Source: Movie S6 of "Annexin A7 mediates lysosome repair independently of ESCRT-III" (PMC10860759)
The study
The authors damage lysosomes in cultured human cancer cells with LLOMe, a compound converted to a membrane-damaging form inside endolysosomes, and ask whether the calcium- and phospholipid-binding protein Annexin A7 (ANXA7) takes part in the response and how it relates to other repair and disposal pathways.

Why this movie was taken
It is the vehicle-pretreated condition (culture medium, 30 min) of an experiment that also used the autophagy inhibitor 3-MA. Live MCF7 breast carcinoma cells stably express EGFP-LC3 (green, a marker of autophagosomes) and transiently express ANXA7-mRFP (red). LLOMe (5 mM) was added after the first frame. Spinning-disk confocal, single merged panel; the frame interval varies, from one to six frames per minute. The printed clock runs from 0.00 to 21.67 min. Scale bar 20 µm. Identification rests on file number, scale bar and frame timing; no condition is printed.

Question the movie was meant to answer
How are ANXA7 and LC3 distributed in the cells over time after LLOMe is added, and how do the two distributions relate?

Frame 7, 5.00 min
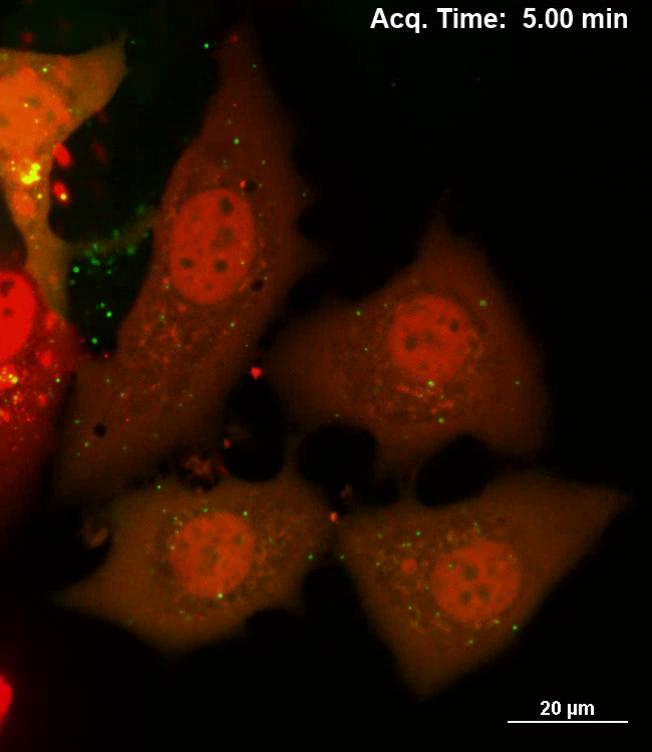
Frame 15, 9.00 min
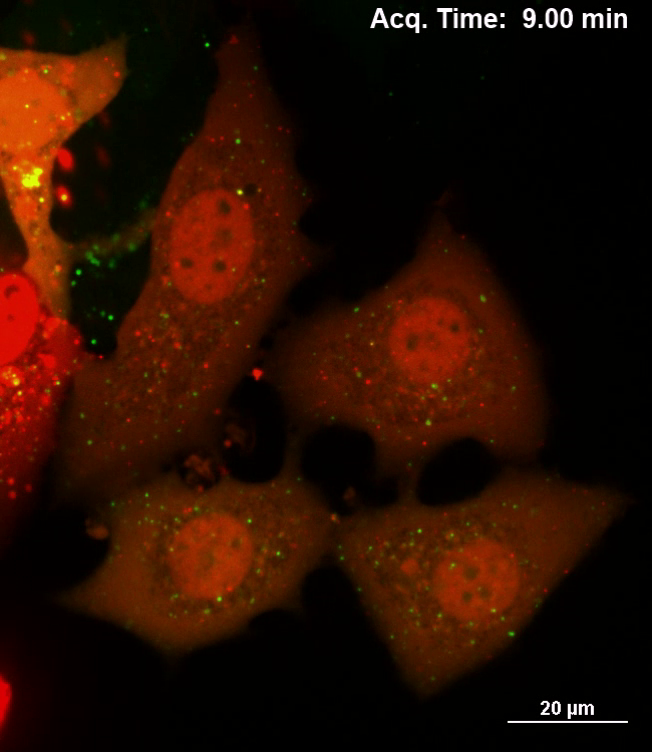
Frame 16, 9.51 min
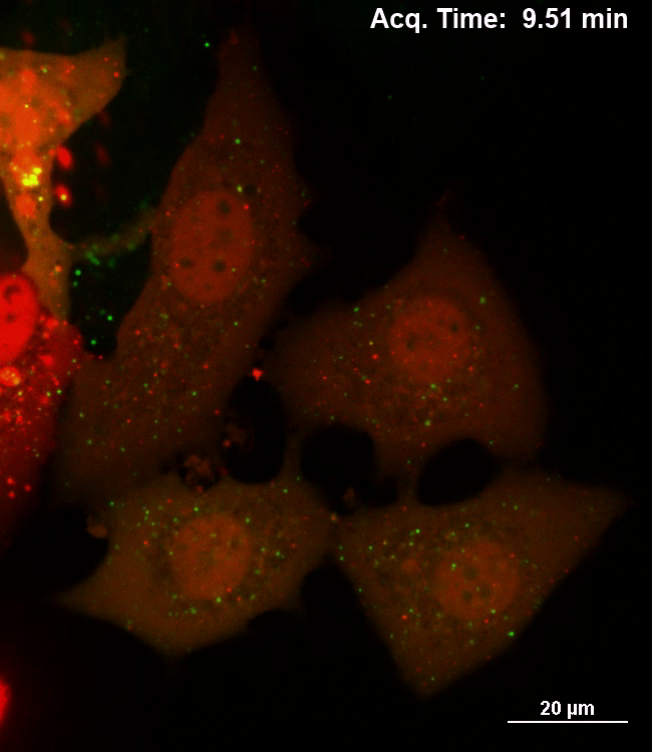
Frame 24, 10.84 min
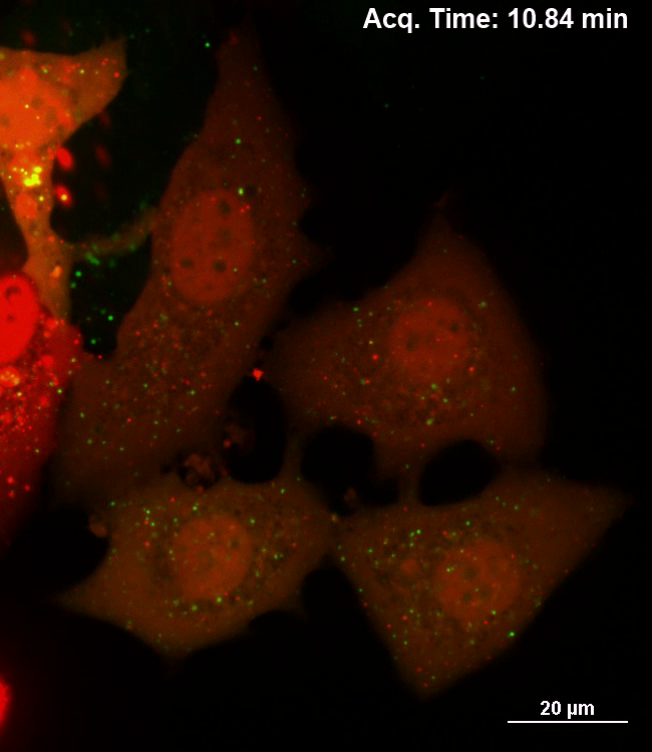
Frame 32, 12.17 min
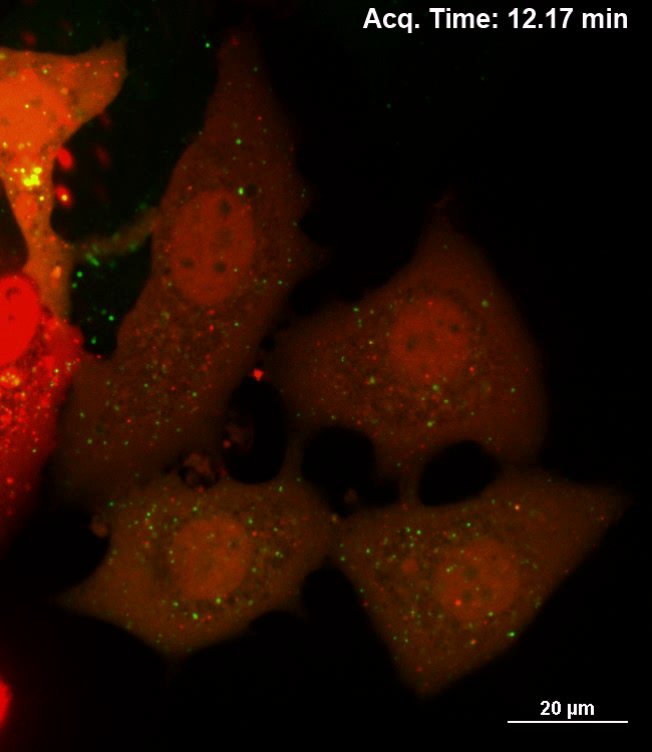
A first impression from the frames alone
LC3 later marks the places where two vacuoles lost their contrast, without clear ANXA7. Seen: after the dark interiors vanish, LC3 slowly builds a faint ring about 2 µm wide in the tail and a haze with attached puncta by the nucleus. Both are visible by 14.50 min and persist to the end. Neither gathers clear ANXA7. Established: LC3 can be conjugated directly to damaged single membranes as well as to autophagosomes. Inference: vacuoles that lost integrity may be coated with LC3, a fate different from that of the ANXA7-marked vacuole. Autophagosomes gathering around a collapsed vacuole, or cytosolic EGFP-LC3 trapped inside it, could look similar.

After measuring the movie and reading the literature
Autophagy marker gathers where two vacuoles faded
In one cell treated with a lysosome-damaging drug, two clear vacuoles lost most of their dark contrast within five to eight minutes, and the autophagy marker LC3 then slowly built up at those two places without a matching rise of the repair protein ANXA7.

What could not be tested comes first. This movie carries no lysosome marker, no breach marker and no probe of LC3 route; the one comparison on offer, 3-MA, went against the first reader's favoured mechanism.

What is seen is narrow and real. One elongated cell holds three dark vacuoles about 2 µm wide that exclude ANXA7-mRFP and EGFP-LC3. The one by the lower nuclear edge loses most contrast between 5.0 and 5.5 min, the tail one between 5.5 and 8 min. Neither site then stands out in green. LC3 rises afterwards to 1.5 and 1.7 times surround. In a test that needs signal around most of a ring, the sites move from ordinary at 7-9 min to the top 1.8% and the very top of search windows. So 2 of 2 faded vacuoles gain LC3, earlier than the reader said. Red shows no build-up, and at the tail it stays about 25% below surround, so that vacuole did not fully fill.

Other measurements narrow the claim. Thirty-eight places in the frame pass the same threshold late; the nuclear site ranks first but the tail ring sixteenth, and most of the others had no resolved vacuole. The coat is therefore not special to lost vacuoles, although both sites were picked from early darkness and lacked LC3 at frames 11-15. A different haze detector missed the tail ring. The ANXA7-marked vacuole, which stays dark with little LC3, is one example and cannot establish separate fates.

Under 3-MA, 2 of 2 vacuoles in one cell fade on a similar schedule and 0 of 2 gain LC3. Fading alone is thus not enough. Published LLOMe-driven direct conjugation resists Vps34 inhibition, so this leans slightly to autophagosome membrane; but the cell is dim, 3-MA is blunt, and the source's blots show it lowering LLOMe-induced lipidation overall. I leave the route open.

The source paper does not report it: it describes puncta, and Fig. 5D stops at 9 min. LC3 on LLOMe-damaged lysosomes, and on vacuoles and ruptured remnants, is known. What remains is the live order of events at two vacuoles in one cell: a new case of a known kind. LAMP1, galectin-3 and cells lacking the ATG16L1 WD40 domain or FIP200, with many vacuoles counted, would decide it.

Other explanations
(1) Autophagosome membrane wrapping or clustering at the remnant, about 40%: for, no LC3 under 3-MA, puncta attached to V2; against, smooth ring at V1 and no growing cup resolved.
(2) LC3 trapped or bound inside a leaky vacuole, about 8%: for, V2 is a filled haze and cytosolic proteins seem to enter; against, LC3 goes on to 1.5-1.7x surround while red does not, and V1 was brighter at its rim.
(3) Unrelated LC3 structures that arrived at the sites, about 12%: for, 36 other sites pass the same threshold and V1 ranks 16th of 38; against, V1 is in a sparse region and both sites were chosen from early darkness, not from LC3.
(4) Vacuoles left the focal plane, about 5%: for, single plane, V1 seems to shrink as it fades; against, ring and pale core stay at the place and V3 stays in focus.
(5) Drift, bleed-through, codec: not supported by checks.

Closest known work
PMC10561555 (opened), nearest: LLOMe puts GFP-LC3A on LAMP1-positive lysosomes in under 12 min, independent of ATG13 and Vps34. Same drug, timescale and idea. Differs: MCF10A cells, lower dose, not an order of events at a large vacuole, and not blocked by Vps34 inhibitor.
PMC12128658 (opened): LC3 on swollen lysosomes and on remnants after rupture; wild-type MEFs with LLOMe show LC3 on vacuoles and puncta. Same remnant idea; different cells, mainly chloroquine.
PMC10481663 (opened): TECPR1-dependent LC3 lipidation after LLOMe. PMC13144738 (opened): calcium leakage at single organelles triggers LC3 lipidation in macrophages.
Abstract only: PMC5813257, PMC10476172, PMC8523161.
LEFT AS NEW: only the live order at two vacuoles in one cell (contrast lost, then LC3), with ANXA7 imaged in the same cell.

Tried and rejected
Disc-median percentile: V1 97.3, V2 99.1, but coarse since puncta enter the null. 20th-percentile haze detector: V2 ranks high, V1 under 0.1 at frames 43-48, a result against V1 by that measure. Ring-centre fit was pulled by the neighbouring punctum. Search for further dark vacuoles gave only gaps and edges in other cells. V2 tracking beyond frame 8 ran off the cell. V3's late LC3 rim (about 1.0 of surround) is too weak to claim, but it weakens a clean split between fates. Exclusivity test: LC3 haze is common elsewhere, so exclusivity is dropped.

